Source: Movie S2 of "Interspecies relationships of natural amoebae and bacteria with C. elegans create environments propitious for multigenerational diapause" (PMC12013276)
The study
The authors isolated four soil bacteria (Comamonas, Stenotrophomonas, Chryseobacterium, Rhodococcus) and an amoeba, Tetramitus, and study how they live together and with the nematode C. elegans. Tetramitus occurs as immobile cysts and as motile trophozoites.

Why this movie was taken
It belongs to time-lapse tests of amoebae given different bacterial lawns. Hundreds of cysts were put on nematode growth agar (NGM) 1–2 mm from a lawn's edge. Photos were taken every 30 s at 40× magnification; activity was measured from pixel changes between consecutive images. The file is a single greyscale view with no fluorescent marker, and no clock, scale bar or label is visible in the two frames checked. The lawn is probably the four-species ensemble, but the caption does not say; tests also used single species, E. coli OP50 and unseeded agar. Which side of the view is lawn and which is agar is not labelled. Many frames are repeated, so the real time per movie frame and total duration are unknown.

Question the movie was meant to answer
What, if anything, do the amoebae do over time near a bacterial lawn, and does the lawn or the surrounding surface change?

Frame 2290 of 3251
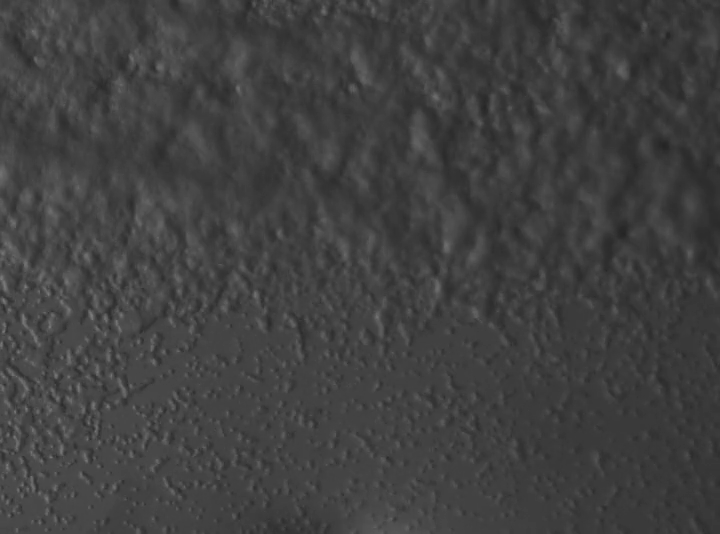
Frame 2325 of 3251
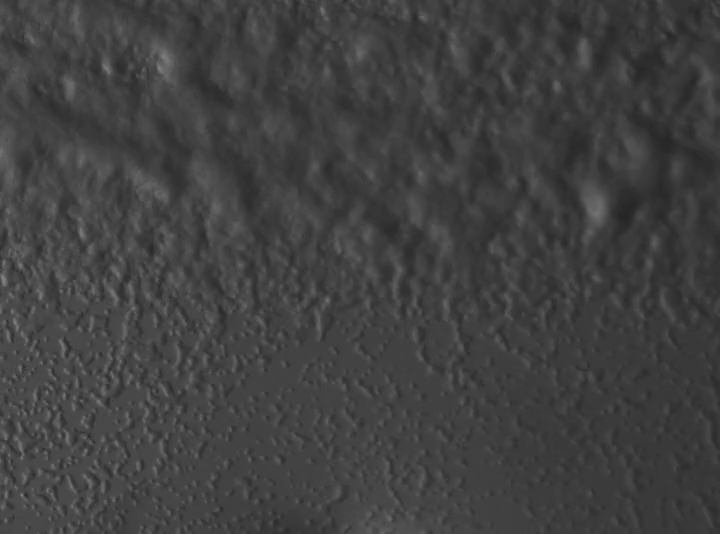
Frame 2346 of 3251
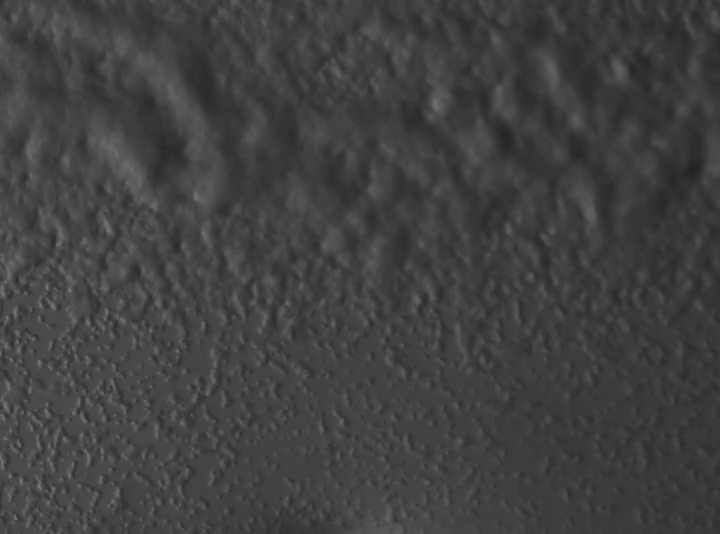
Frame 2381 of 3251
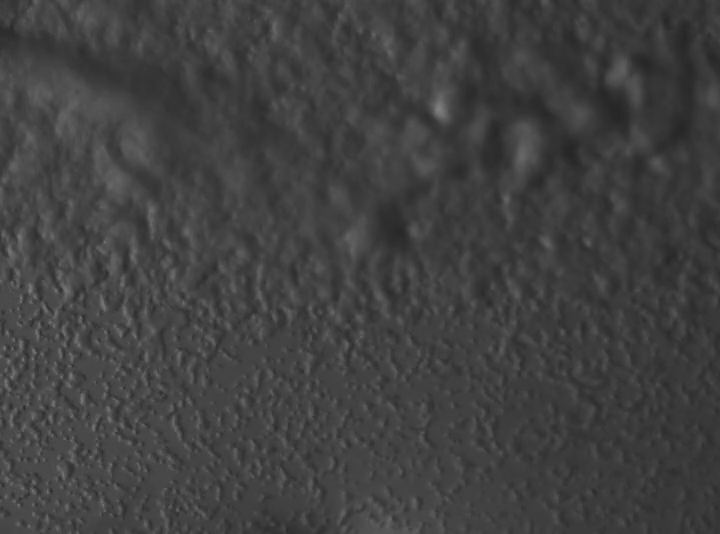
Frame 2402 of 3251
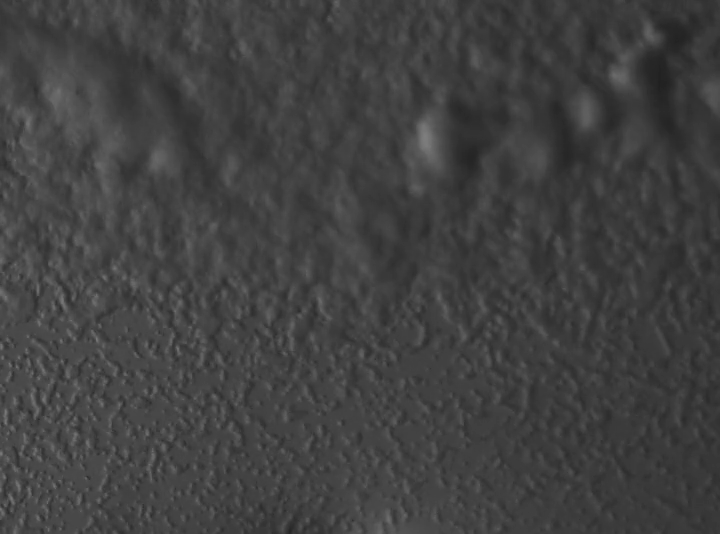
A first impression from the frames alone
The original lawn edge is hidden by the crowd, then returns in almost the same place as a smooth band. Seen: from about 2290 to 2679 the mesh of cells blurs the edge, and distinct bodies lie well inside the old rim. By 2765 a sharp convex boundary returns close to the frame 1 edge, with a smooth fine-grained band behind it roughly where the thick rim stood and clumps outside it. A fixed mark at the far agar margin argues against stage drift. Inference: the surface keeps a memory of the lawn footprint, perhaps as matrix, a drying-ring deposit, altered wetting or uneaten bacteria, and cells sort differently on the two sides. The notes describe the band but not its match to the original rim.

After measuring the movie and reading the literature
Grazed lawn's old edge reappears as amoebae stop
In one movie, after amoebae overran a bacterial lawn and stopped moving, a curved boundary showed again close to the lawn's original edge, with a smooth strip just inside it and clumps on the agar outside.

The tests that would show cause are missing: there is no washed-lawn control, no unseeded control movie and no stain. What follows is one edge in one movie (1 of 1); 0 of 3 other movies can test it.

Amoebae settle in the thick rim of a bacterial lawn, spread over it, then spill onto bare agar. At peak crowding, frames 2449-2551, the edge cannot be told from control lines. When the crowd stops, a curved boundary is back. In 5 of 5 frames from 2749 to 3247 a freely searched boundary keeps the original shape (correlation 0.83-0.93), and the original arc fits better than a straight or inverted one. The position is less exact. The texture boundary lies 19-25 pixels inside the old edge, whereas the first clean agar gaps lie a median 18 pixels outside it, with only about 60% of windows within 25 pixels. A faint edge is visible by 2599-2653, so full loss was shorter than first described. Registration found no drift, but late in the movie it may rest on fixed shading.

A smooth strip inside the boundary overlaps the original rim, which was 80-93 pixels deep; it is clear in mid-view, wider at left and weak at right. Outside, cells form separate clumps. Motion fell to half its peak at 2707-2791 in 6 of 6 regions, the interval in which the boundary sharpened.

The ordinary account is that a trace of the lawn edge persisted, was covered by thick moving cells and was uncovered when they settled. Settling as cysts is inferred from the paper's activity plateau. A stronger reading, that the old lawn surface steers how cells settle, is untested and has evidence against it: deep inside the footprint at left the texture is as coarse as on agar, with clumps and gaps. Only the rim strip differs, and my measure cannot separate a smooth sheet there from bare agar. Leftover bacteria, matrix, a drying deposit or flattened cysts all remain possible.

The source paper partly shows this already. Fig 7A has a line at the old OP50 lawn edge behind the amoeba front, with cyst patches outside. Fig 1G at 60 hours shows no returning edge. Passages read do not discuss it. Surface-dependent clumping is reported for Acanthamoeba on lens materials. What is left as new is the loss and return over time and its overlay on the starting edge.

Verdict: observation confirmed in shape and approximate place; persistence likely; surface memory acting on cells unproved.

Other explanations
1) Unmasking only, with no different cell behaviour: the lawn step was hidden by layers of cells and defocus. For: blur clears as cells stop and a faint edge precedes arrest. Against: texture contrast reverses from early frames (rough inside, clean outside). This is the default; about 0.5, overlapping the favoured account.
2) Uneaten bacteria in the rim. For: overlap with the rim; grain finer than the clumps (autocorrelation reaches zero near 4 against 6 px). Against, weakly: motion in the band was high until arrest (peak 0.46 left, 0.30 right, against 0.48 and 0.33 on agar). Cannot be separated from matrix, deposit or flattened cysts; about 0.3 for the material.
3) A new boundary made by the amoebae, unrelated to the lawn: shape match argues against; about 0.07.
4) Plate drift, splice or frozen frames creating the match: no kept consecutive pair is identical and change decays smoothly; late drift only partly excluded; about 0.04.

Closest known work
Nearest opened: PMC12013276 (the source). Same: Fig 7A, edge line persisting after grazing with cyst patches outside. New here: the time course of loss and return, the overlay with the starting edge, and the smooth strip. PMC9806144 (opened, abstract passages only): Acanthamoeba aggregation depends on contact-lens material, with encystment; shared idea of surface-dependent clumping, but another amoeba and no lawn. PMC7641382 (not opened; abstract): amoebae reduce preformed biofilm; no edge trace. PMC5428518 (not opened; abstract): drying-ring deposits, no amoebae. Eight searches for amoebae on lawns, cysts, footprints and drying rings returned no report of a returning lawn edge; they cover titles and abstracts only.

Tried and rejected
First edge tracers were noisy and jumped between clump rows; their less exact results are reported above. Whole-footprint sorting of cells: not supported, since at left the coarse texture about 200 px inside (4.27) equals that outside (3.5-4.3), and clumps and gaps are seen there. 'No gaps in the band': withdrawn, because the bare-agar measure scores 0.13-0.25 of the mid-view and right band at 40 px inside as bare at 3025-3247, near the 0.2-0.4 outside; it cannot tell a smooth sheet from clean agar. Earlier stopping on one side: not found, half-fall times overlap. Naming the band as cysts by grain size: inconclusive. Frozen or spliced ending: rejected.

